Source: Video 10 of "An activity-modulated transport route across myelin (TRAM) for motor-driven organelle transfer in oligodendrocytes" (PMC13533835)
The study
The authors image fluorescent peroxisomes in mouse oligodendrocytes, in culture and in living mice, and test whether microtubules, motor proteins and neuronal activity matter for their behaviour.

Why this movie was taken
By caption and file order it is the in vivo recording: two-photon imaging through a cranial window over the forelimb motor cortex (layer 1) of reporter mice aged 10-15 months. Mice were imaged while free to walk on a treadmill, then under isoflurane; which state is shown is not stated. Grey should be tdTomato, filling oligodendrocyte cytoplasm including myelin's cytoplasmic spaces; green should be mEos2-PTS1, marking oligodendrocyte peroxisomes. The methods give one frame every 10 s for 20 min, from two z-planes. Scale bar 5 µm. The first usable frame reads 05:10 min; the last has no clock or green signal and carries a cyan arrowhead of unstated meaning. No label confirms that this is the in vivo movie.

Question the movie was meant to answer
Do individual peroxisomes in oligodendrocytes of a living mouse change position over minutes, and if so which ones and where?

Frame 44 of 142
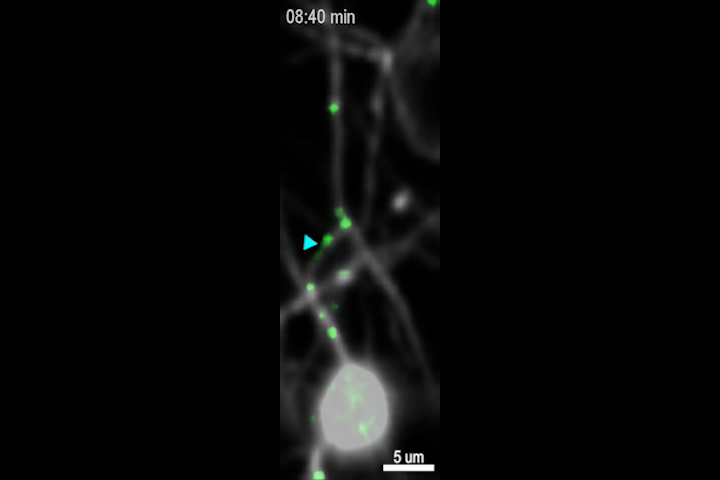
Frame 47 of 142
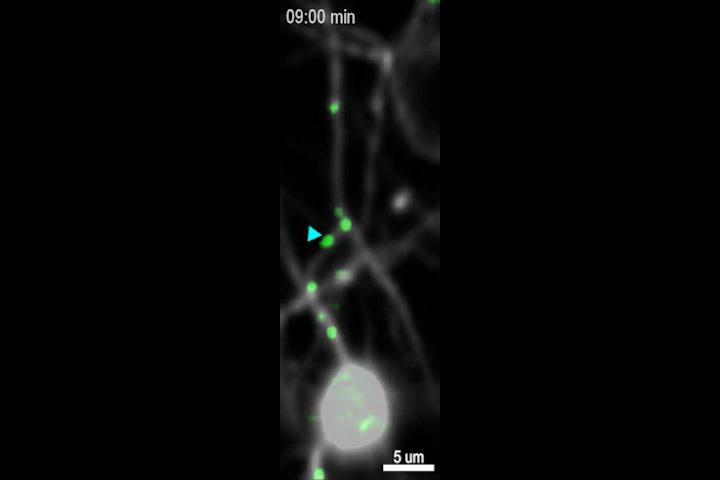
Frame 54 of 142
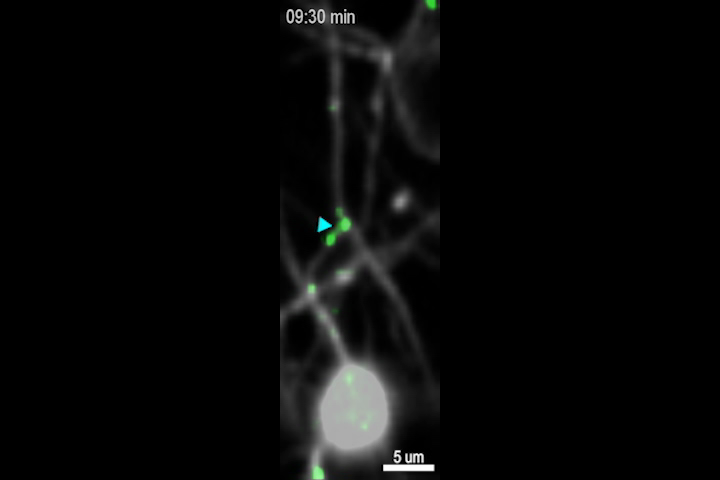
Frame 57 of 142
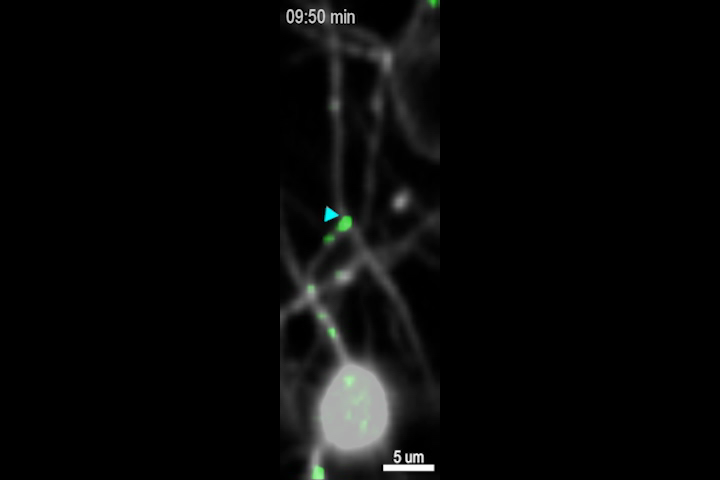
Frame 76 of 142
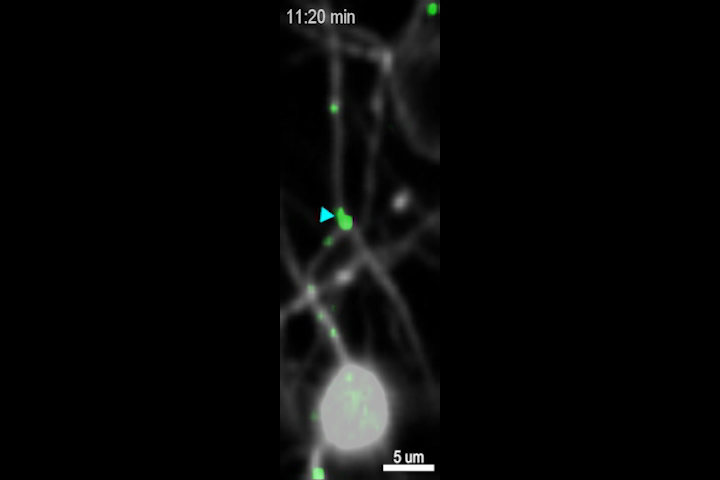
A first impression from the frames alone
One-in, one-out behaviour: each occupied site gains signal on arrival and returns to about its earlier occupancy after a departure. Seen: the branch resident's site is brighter only during the 08:50-09:20 visit. The junction is about half as bright again from 09:40-09:50 until the 12:40-12:50 release. The sheath resident's site carries extra signal at 14:10, then splits into one staying and one leaving spot by 14:20. At the last site the leaving spot is brighter than the faint arrival had been. Inference: these sites may hold a limited number of peroxisomes, with an arrival displacing a resident or joining it briefly, so delivery to myelin could be a relay. Simple pausing of one organelle and depth changes are live alternatives.

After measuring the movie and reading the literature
Moving peroxisome passes parked ones; no exchange shown
In one oligodendrocyte, one moving peroxisome appears to travel past parked ones, with each of two parking places gaining roughly one organelle's worth of extra light while it is there, which simple passing-through predicts and which does not show that arrivals push residents out.

Peroxisomes in an oligodendrocyte mostly sit still while a few travel. The first reader saw parking sites brighten when a traveller arrived and settle back when one left, and suggested limited-capacity sites where arrivals displace residents. The test that would decide this, colouring only residents or travellers, was not done and cannot be done from the file. What follows rests on one traveller in one cell, meeting three sites.

I rebuilt 60 clean time points, because frames repeat and interlace. The tdTomato layer is a still image, so depth is unchecked. The brightness claim is clear at one site of three: the branch, about 20,700 during the visit against 8,000-10,000 otherwise. It is partial at the junction, where the first minute or so stays within ordinary range and a firm plateau begins only at 11:00. It fails at the sheath, which swings between 423 and 10,770 unvisited, so 11,132 says little. The stretch and split there are real.

A return to the earlier level is what any passing organelle would produce. Branch gain (12,069) and fork loss (10,351) are near one lone traveller (10,074). The junction does not fit so neatly: its gain is too small early and too large late. Unvisited sites also brighten up to twofold for 40 s. Branch and sheath residents stay within about 0.1 um, and isolated views either side of the sheath resident fall near one line at about 0.17 um/s, though the 14:00 position is not seen. The brighter leaver is not telling, since the parked traveller alone dimmed more than fivefold in 30 s. Against capacity, the fork lost one organelle and was not refilled to its earlier level in 7 min.

Supplementary Video 3, in culture, gives one more traveller and two meetings. It is located in each frame through a cluster and up to a second resident; both sites gain for about one frame and fall back. The final exit is weak, and the cluster brightens again later without an identified visitor. Videos 8, 5 and 9 could not be scored.

The paper already describes pauses, crossing and stalls among stationary peroxisomes. No figure was available to open; both supplements were opened and have nothing on this. Interchange of parked and moving organelles is an established idea for axonal mitochondria; passing and pausing are known in axons in vivo.

Conclusion: most likely one pausing, passing peroxisome whose light adds to that of residents. Who leaves the branch and the junction remains inferred.

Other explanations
1. Displacement or relay (arrival stays, resident leaves): about 10% at one or more sites. For: merged about 40 s at the branch and 3 min at the junction, and traveller and branch resident are similarly bright (10,074 versus 8,674), so a swap would be invisible; the Video 3 exit from B is weak. Against: branch and sheath resident positions unchanged and a near-linear sheath track; the Video 3 passage through A is resolved (1 of 1).

2. Fixed capacity with one-for-one replacement: about 3%. Against: the fork lost one and was not refilled to its earlier level in 7 min; the junction held added signal for 3 min.

3. Depth, focus or photon fluctuation as the main cause: about 7% for branch and junction, likely for sheath brightness. For: unvisited ratios up to 2.00; sheath 423-10,770 and procL 842-11,756. Against: the branch window is first of 57 and most site pairs correlate weakly, which argues against whole-field focus but not local depth.

4. Fusion then fission, or content exchange: not testable here, under 3%.

5. Display: duplicated and interlaced frames were avoided; filtering and contrast adjustment make brightness only semi-quantitative.

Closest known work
Nearest: PMC13533835 (source, opened): same movie, with travel, pauses, crossing and loss of focus. Left as new: only site-brightness measurements, which show no new mechanism.

PMC8216566 (opened): model of axonal mitochondria, 'Changing of the Guard' (moving organelles replace stationary ones) and 'Space Station' (transient fusion with a fixed number per site). Same idea as the relay; differs in organelle and cell, is a model, and its exchange is stochastic rather than forced one-for-one.

PMC9718525 (opened): in vivo two-photon imaging in layer 1 axons; organelles overtake, pass and pause. Same behaviour; different cell and organelles.

PMC5888202 (opened, search terms found nothing): abstract only, MIRO1 and peroxisome motility.

PMC4882512 (not opened): abstract mentions saltatory peroxisome movement.

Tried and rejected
Circular-shift ranks (1/60 at all three sites) and the sheath bootstrap were not relied on, because windows were chosen from the movie and the sheath peak is only 11,132 versus 10,770. Robust z-scores were insensitive, since the visit widened the spread (junction plateau z 1.6). A single constant quantum was rejected for the junction. Whole-field focus change was rejected from weak correlations between sites; tdTomato could not serve as control. Video 3 raw apertures include a green haze; local background subtraction was added. Transient maps of Videos 8 and 5 were too dense or dim to score individual meetings. A check returned no output and was rerun as 41 and 42.

